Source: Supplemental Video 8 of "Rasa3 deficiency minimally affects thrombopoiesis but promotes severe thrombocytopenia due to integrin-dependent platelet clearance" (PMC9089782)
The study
Rasa3 is a negative regulator of the small GTPase Rap1 in platelets, and Rasa3-mutant mice have very low platelet counts. The authors study platelet production and the fate of circulating platelets in these mice, partly by transfusing labelled platelets into wild-type mice.

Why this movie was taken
It is the mutant half of a pair of liver movies; Supplemental Video 7 shows control platelets. A living, anaesthetised wild-type mouse received EGFP-expressing "hlb" platelets (R3hlb/hlb Cdg1+/- in the methods; the video legend prints R3+/+, probably a typing error). The methods place liver imaging 18-24 h after transfusion. Whether this recipient was splenectomised or sham-operated is not stated. Green: transfused EGFP platelets; the recipient's own platelets are unlabelled. Red: Kupffer cells (liver macrophages), labelled with injected anti-F4/80-AF647. Single panel, laser scanning confocal intravital microscopy, 2.55 s per frame, about 5 min; printed clock in min:s. Scale bar 20 µm.

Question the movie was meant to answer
How do transfused mutant platelets behave in the liver, and what contact, if any, do they have with Kupffer cells?

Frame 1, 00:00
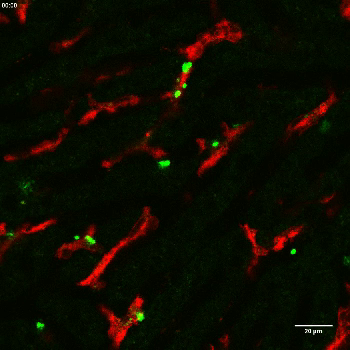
In this living liver, Kupffer cells sit within the sinusoids, the narrow, slow-flow capillaries between plates of hepatocytes, where they sample passing blood and can capture and engulf aged or altered platelets. F4/80 marks them here as elongated, branched cells stretched along largely parallel paths, as expected for cells lining sinusoids; the dark areas between them are unlabelled hepatocytes and vessel lumen.

The transfused platelets carry a Rasa3 mutation. Rasa3 normally switches Rap1 off, so its loss should favour active Rap1 and sticky integrins, even in unstimulated platelets. The recipient is wild type, so the movie asks whether defective platelets are held by normal macrophages or pass through.

At this moment, most bright EGFP signals lie on or beside Kupffer cells, with several along one cell, while a few have no obvious macrophage next to them in this optical plane. Some signals are several micrometres wide, larger than a single mouse platelet, so they are probably small clusters or closely packed platelets. Fainter specks overlapping some Kupffer cells could be ingested material, platelets at another depth or autofluorescence. The association is therefore already present, but one frame cannot separate passing contact from firm adhesion or uptake; how long each platelet stays will help distinguish these.

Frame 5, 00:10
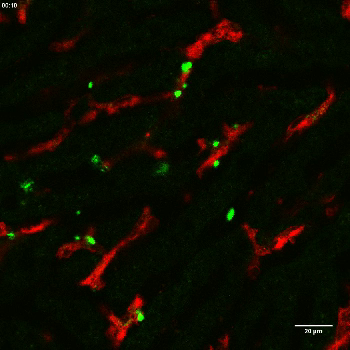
The transfused Rasa3-mutant platelets now separate into two populations: some held at Kupffer cells, others carried through by sinusoidal flow. The three signals along the upper macrophage keep their places for the full 10 s, as do those on several other Kupffer cells, so these contacts outlast simple passage. By contrast, the two isolated platelets seen at the start are gone one frame later, and others appear only once, as expected for cells crossing the field between scans.

Some contacts are changing. The bright signal at one Kupffer tip stays about 7 s, then dims and spreads, probably loosening or shifting in depth. A platelet appears at that cell's opposite tip, and another beside a neighbouring macrophage, though sliding cannot be told from replacement.

Holding is not exclusive to visible macrophages, since one grainy signal persists away from them. Flowing signals are also broad, so width alone is weaker evidence for clusters than I suggested. No uptake is demonstrated.

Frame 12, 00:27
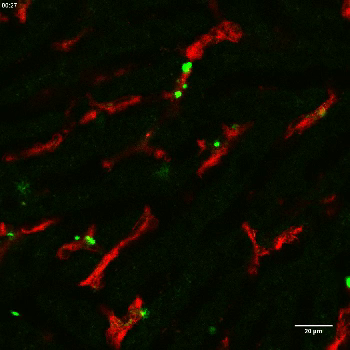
The mutant platelets are showing a range of contact times with Kupffer cells, from seconds to stable holding. The three signals on the upper macrophage have stayed put for all 27 s, long enough to suggest adhesion against flow or earlier uptake; active Rap1 and integrins could contribute to adhesion, but the movie does not test that. Nearby, another platelet arrives at about 20 s, holds its place for some 5 s, then is gone. The two signals beside a tip of the curved Kupffer cell to the lower left of that macrophage also leave, so macrophage contact does not always end in capture.

At the opposite tip of the same curved cell, the signal that dimmed and spread at 00:10 has not gone: a faint, diffuse patch stays just beside the tip. The platelet has therefore probably slipped out of the focal plane rather than been carried away.

On the Kupffer cell at far right, a signal appears near one end and shifts about 6 µm along the cell over 7 s. This is much slower than the platelets swept away between scans, so it is probably sliding or rolling along the surface, though replacement or transport inside cannot be excluded. No engulfment is evident.

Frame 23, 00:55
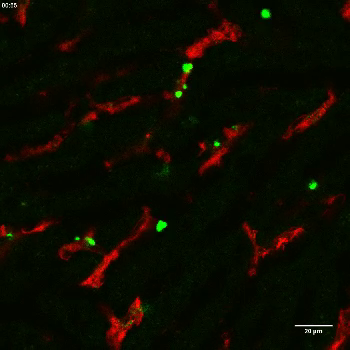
The mutant platelets keep sorting into firmly held and mobile ones, and one mobile contact now appears to end in release. On the far-right Kupffer cell, the signal creeps about 5 µm along the cell by 00:38; at 00:40 one is at the opposite tip, some 20 µm on, and by 00:43 it is gone. This order fits a platelet braked on the surface and then let go into the flow better than cargo inside the macrophage, though a second platelet at the tip would look the same.

The three signals on the upper macrophage stay fixed for 55 s, as do those on the central and small lower-left cells. None visibly grows by gathering more platelets, so these sites look like stable retention rather than expanding aggregates. The diffuse patch beside the curved macrophage's tip also stays. The bright signal on the bottom macrophage fades early, through detachment or a depth shift.

Fresh signals still appear, so capture is incomplete. One spot below the Y-shaped macrophage is occupied at 00:45, empty at 00:48 and occupied again at 00:50, which points to successive passers along one channel rather than a pausing platelet. Still no macrophage visibly wraps around a platelet.

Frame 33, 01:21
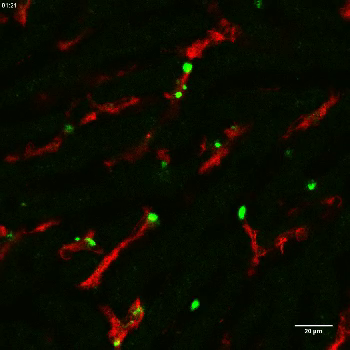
The Kupffer cells are still catching mutant platelets, and capture can now be followed at two sites. The upper tip of the long macrophage has a platelet signal beside it at 00:55 and none at 01:00 or 01:03. A new one appears by 01:08, shifts about 2 µm onto the cell by 01:13 and stays, as if a loose contact had become firmer. At the tip of the curved macrophage, where a diffuse patch had lingered since 00:10, a compact spot forms at 01:16 to 01:21. Either the same platelet is rising back into focus as the tip draws it in, or a new one has been caught.

Elsewhere, a faint platelet signal leaves the end of one upper-left Kupffer cell and creeps 8–9 µm toward the next, at roughly 0.6 µm/s through several intermediate positions. This is the best evidence yet for slow sliding of a single platelet or small cluster.

The upper macrophage keeps its three signals for 81 s. Another signal holds throughout this interval with no visible macrophage beside it, so endothelium or an out-of-plane cell may also retain platelets. Around the Y-shaped macrophage, signals only come and go. On the bottom macrophage, faint signal overlaps the cell more, but depth overlap could explain this, so uptake remains unproven.

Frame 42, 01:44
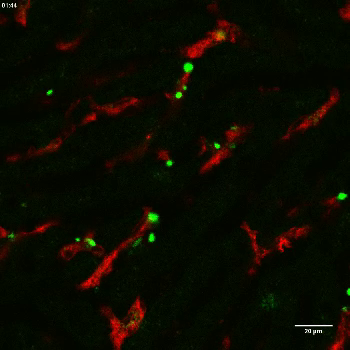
The Kupffer cells gain new platelet contacts while weaker ones let go, and the firmest hold on. The upper macrophage keeps its three signals for 104 s, and the platelet at the long macrophage's tip has stayed about 36 s, longer than a passing contact. The spot at the curved macrophage's tip becomes round and bright by 01:26, shifts about 3 µm and is still there at 01:44, while the diffuse patch below it fades. That exchange suggests one platelet moving into the focal plane.

A small macrophage at far right gains a bright signal at 01:33, where it had a curled process, and still has it about 10 s later. The platelet held nearby without a visible macrophage is present until 01:39, so the newcomer is a separate arrival; the older one is gone by 01:41, after about 46 s, so that hold was reversible or it left the focal plane.

On the bottom macrophage, a signal stays at the lower tip until 01:39, appears at another arm at 01:41, then is gone, through sliding or replacement. The upper-left slider fades beside the next cell, so no handover is confirmed.

Several Kupffer cells reshape their edges, suggesting active membrane probing. A new overlap on the topmost macrophage arises within 5 s, probably surface contact rather than completed uptake.

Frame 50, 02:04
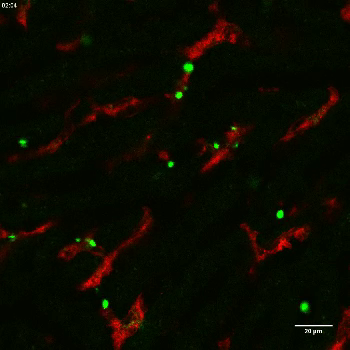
The mutant platelets now show that long holds at Kupffer cells can end or endure. The platelet caught at the long macrophage's upper tip dims after 01:46 and is lost by 01:54, after roughly 40 s: it detached or left the focal plane. The overlap on the topmost macrophage also disappears by 01:51, after about 10 s, which fits brief surface contact and argues against uptake. By contrast, the round signal at the curved macrophage's tip stays bright and in place, now some 45 s after it first came into view, so that contact has already outlasted the one at the long cell.

The upper macrophage still keeps its three signals at 124 s, and the central and small lower-left cells keep theirs, so stable retention is confined to certain sites.

Slow sliding recurs. Beside the left end of an upper-left Kupffer cell, a faint signal appears by 01:51, brightens and creeps about 7 µm by 02:04, probably braked by repeated weak bonds. At the bottom-right macrophage, a signal that had rested for about 12 s moves a similar distance within 5 s, then is lost. One platelet touches the Y-shaped cell only at 01:51. The bottom macrophage has a new contact at 02:04, too recent to classify.

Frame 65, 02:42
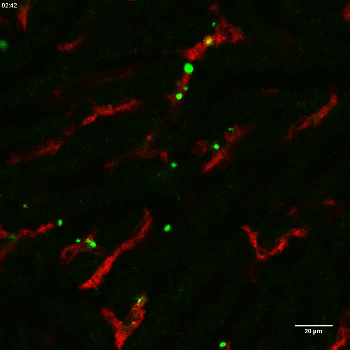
The mutant platelets repeatedly brake on Kupffer cells and then let go, while a few stay locked in place. On the central macrophage, a faint signal that had stayed near the cell's waist starts to slide along its edge after 02:07: about 7 µm with a near-pause from 02:17 to 02:27, a last jump of about 7 µm by 02:29, then loss by 02:32. The upper-left slider follows the same rhythm: a pause from 02:12 to 02:22, then a further shift of about 7 µm by 02:29, before it leaves the field. This stop-and-go motion fits bonds forming and breaking under flow, although the bonds themselves are not shown.

The topmost macrophage has a new signal by 02:29, which moves about 3 µm along the cell body and still overlaps it at 02:42. A second overlap arises at the upper tip of the bottom macrophage by 02:37 to 02:40. In both, uptake and surface adhesion remain indistinguishable.

The upper macrophage keeps its three signals for 162 s, and the curved macrophage's tip keeps its bright spot, now for about 85 s. A small macrophage at the lower edge of the field has a signal beside it at 02:42, too recent to classify. The platelet at the Y-shaped cell's tip at 02:37 is gone 5 s later. No engulfment or aggregate growth is visible.

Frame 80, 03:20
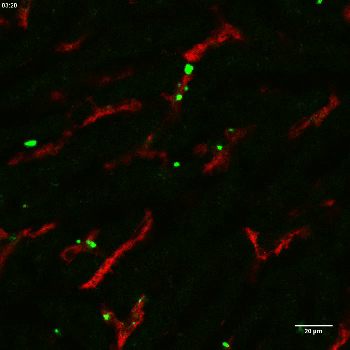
Most mutant platelets are still flowing past, but one newcomer is caught and kept. The platelet that reached the small macrophage at the lower edge at 02:42 stays beside it through 03:20, about 38 s, and by 03:20 the macrophage shows a thin process just beyond it. A second signal touches the held one at 03:02 and is gone by 03:05, so no lasting aggregate forms. The spot at the curved macrophage's tip has also held, for about two minutes, although it now sits a few micrometres from the visible tip; an unseen part of the cell or the vessel wall may hold it.

Weaker contacts break. Several bright signals around the Y-shaped macrophage at 03:13 are gone by 03:20, and none was captured there, so delivery of platelets is not what limits holding. Adhesion probably depends on local bonds, flow or platelet state. The signal overlapping the topmost macrophage is lost by 02:47, which favours reversible surface contact over uptake. A platelet at the tip of a lower-left macrophage shifts slightly onto it by 02:47 and is gone by 02:50.

The upper, central and small lower-left cells keep their signals for 200 s. The overlap at the bottom macrophage's upper tip persists as it narrows, and its other arm gains a contact at 03:18. Engulfment is still not visible.

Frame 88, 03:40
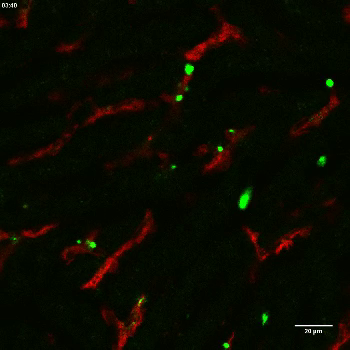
The mutant platelets continue to span three behaviours: held, slowly braked and freely carried. Beside the lower end of the upper-left Kupffer cell, a broad platelet signal travels about 10 µm along the cell from 03:20 to 03:28 and is gone at 03:30. At just over 1 µm/s, it probably rolls or slides on weak, short-lived bonds, although drift in a slow sinusoid is possible.

The platelet held beside the curved macrophage's tip, bright since about 01:23, drifts back 2–3 µm in 20 s and then dims from 03:38. It probably begins to leave the focal plane, since it stays in place as it dims; loss of EGFP after uptake would look similar.

The bottom macrophage's arm contact lasts about 10 s, then is lost by 03:30, so it was temporary, while the narrow overlap at that cell's upper tip remains. The topmost macrophage is touched only at 03:30, and the large signal near the Y-shaped cell at 03:40 is a new arrival; flow during scanning could stretch it, so it need not be an aggregate.

The upper macrophage keeps its three signals for 220 s, as do the central and small lower-left cells theirs, and the lower-edge platelet has now stayed about 58 s. Engulfment is still not visible.

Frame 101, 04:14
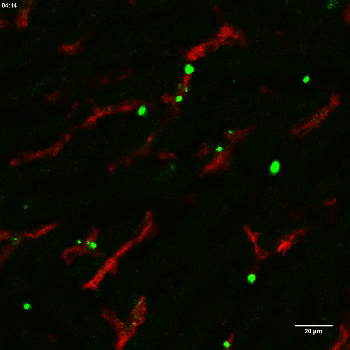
The mutant platelets can move slowly even where no Kupffer cell is visible. One signal moves away from the tip of the right-hand macrophage, covering about 13 µm from 03:40 to 03:58, at roughly 0.7 µm/s. Another, below the central macrophage, creeps about 5 µm from 03:46 to 03:58, shifts about 8 µm by 04:03, then is lost from that path, as if a brake had released. Endothelium, an out-of-plane macrophage or locally slow flow could explain this, so slow movement alone is weak evidence for bonds to Kupffer cells.

The overlap at the upper tip of the bottom macrophage, there since about 02:40, stays visible to 04:11 and is fainter by 04:14, as a narrow streak along the process. Its long stay within the macrophage outline fits a platelet tightly bound or already inside, but one optical plane cannot decide. The spot near the curved macrophage's tip also fades to a faint trace. The Y-shaped cell is touched briefly at 04:08, and the new signals below it and beside an upper-left macrophage are too recent to classify.

The upper macrophage still has its three signals at 254 s, the middle one now much dimmer, and the central, small lower-left and lower-edge cells keep theirs, with no visible aggregate growth or engulfment.

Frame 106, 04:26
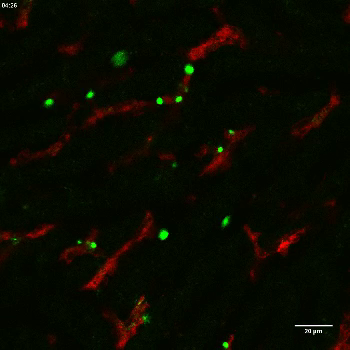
The mutant platelets pass the same macrophages repeatedly, and only a minority are held. In the gap between the Y-shaped Kupffer cell and its neighbour, one signal appears at 04:16 and another at 04:24, each gone by the next scan. They probably follow one sinusoidal channel, so closeness to a macrophage is not enough for capture. The signal below the Y-shaped cell is lost by 04:16, and the one beside the upper-left macrophage by 04:19, so both earlier contacts were brief.

On the bottom macrophage, two signals appear by 04:19. The one at the tip is gone by 04:21, while the one along the side stays about 7 s, still too short to call firm adhesion. At the lower edge, the platelet held since 02:42 stays in place as a second signal touches the macrophage's process at 04:24 and leaves by 04:26, so a retained platelet does not readily recruit others.

The upper macrophage still has its three signals at 266 s, the middle one faint, and the central and small lower-left cells keep theirs, without visible engulfment. A faint spot still marks the curved macrophage's tip. Several new signals at 04:26 are too recent to classify.

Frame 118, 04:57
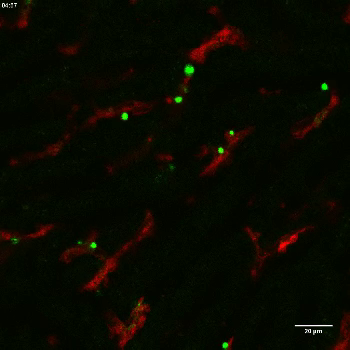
The Kupffer cells end the movie with a few mutant platelet signals fixed while the rest pass by. The upper macrophage still carries its two bright signals after 297 s; the middle one has dimmed to a trace, and a fourth beside them at 04:26 is gone by 04:31. The central cell keeps both of its signals, the upper one now sharper and brighter than at first. The small lower-left cell keeps its round bright signal, but the smaller ones beside it have faded. Focus change, bleaching or loss of EGFP after uptake could each dim a signal, though brightening on the central cell favours a shift in focus for some. The bottom macrophage's side contact is still there at 04:31 but is lost by 04:36, so it lasted only 12 to 17 s. The two bright new arrivals at 04:57 cannot be classified.

Not all lasting contacts date from before imaging. The platelet at the lower-edge macrophage arrived at 02:42 and has stayed 135 s, and a spot has marked the curved macrophage's tip since about 01:16, dimming after 03:35. Most contacts followed from arrival lasted seconds to about 40 s, so stable holding is an infrequent outcome, but it can begin within minutes. No engulfment is seen happening, and slower uptake is not excluded. Whether the Rasa3 mutation increases holding requires comparison with control platelets.

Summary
Kupffer cells line the liver's slow-flow sinusoids and sample the blood, and here they meet Rasa3-mutant platelets. Loss of Rasa3 function is expected to keep Rap1 active and integrins sticky, though neither is visible here. Platelet signals behaved in three ways from 00:00 to 04:57. Most appeared for only a scan or two, carried by flow. Some crept at roughly 0.5 to 1.3 µm/s, along macrophages (01:06–01:21, 01:51–02:04, 03:20–03:28) but also where none was visible (03:40–04:03). A few were retained: the upper, central and small lower-left macrophages held signals for the whole 297 s, although several of these dimmed.

Many followed contacts were reversible, including one of about 40 s at the long macrophage's tip (01:08–01:46) and one of about 46 s with no visible macrophage (00:53–01:39). Lasting capture also began during imaging. A platelet reached the small lower-edge macrophage at 02:42 and stayed 135 s, to the end. At the curved macrophage's tip, a compact spot formed at 01:16–01:23, stayed bright to 03:35 and remained as a trace. A third signal overlapped the bottom macrophage's upper tip from 02:40 and narrowed, but did not disappear.

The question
The movie answers it partly. Mutant platelets do contact Kupffer cells, in ways ranging from passing touch through slow sliding to holding for minutes. Many still pass or detach, so contact does not guarantee capture.

No engulfment is seen happening. Held signals could be on the surface, already internalised, or at another depth, because this is one optical plane. Five minutes is also short against the 18–24 h since transfusion.

In the control movie, platelets also touch Kupffer cells, and one signal is held from the start until 03:20, then is gone at 03:23. Long holding is therefore not unique to mutant platelets. The mutant field has more held sites, but also two to three times more F4/80-marked area, so two single fields cannot show that the mutation increases retention. Among passing signals, overlap with or closeness to a Kupffer cell is about 1.8–1.9 times the chance level in both movies. Counts across fields and animals, scaled to Kupffer cell area, are needed.

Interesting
1. Retention is selective. The upper macrophage kept its two brightest signals while the Y-shaped cell held none for long, despite repeated passers. Local flow, macrophage receptors or the state of each platelet may decide this; in other work, the Kupffer receptor CLEC4F matters for destroying desialylated platelets (PMC8564511). I am fairly sure of the pattern, not the cause; flow mapping with beads and receptor blockade could test it.

2. Held signals change slowly. The middle signal on the upper macrophage falls to a trace while its neighbours stay bright, and the smaller signals on the small lower-left cell fade. The upper signal on the central cell instead brightens, and shifts about 4 µm relative to its neighbour. This might reflect uptake, transport or macrophage movement, but the F4/80 signal also weakens, so bleaching and focus drift could mimic it. Confidence is low; z-stacks with a pH-sensitive platelet label and a surface-only antibody would help.

3. Many flowing signals are about 4–5 µm long, larger than a typical mouse platelet. Control platelets look at least as large, so this size is not evidence for mutant clusters or giant platelets; blur, saturation and motion during scanning probably contribute, and other transfused EGFP cells are possible. CD41 and CD45 labelling with imaging cytometry would tell.

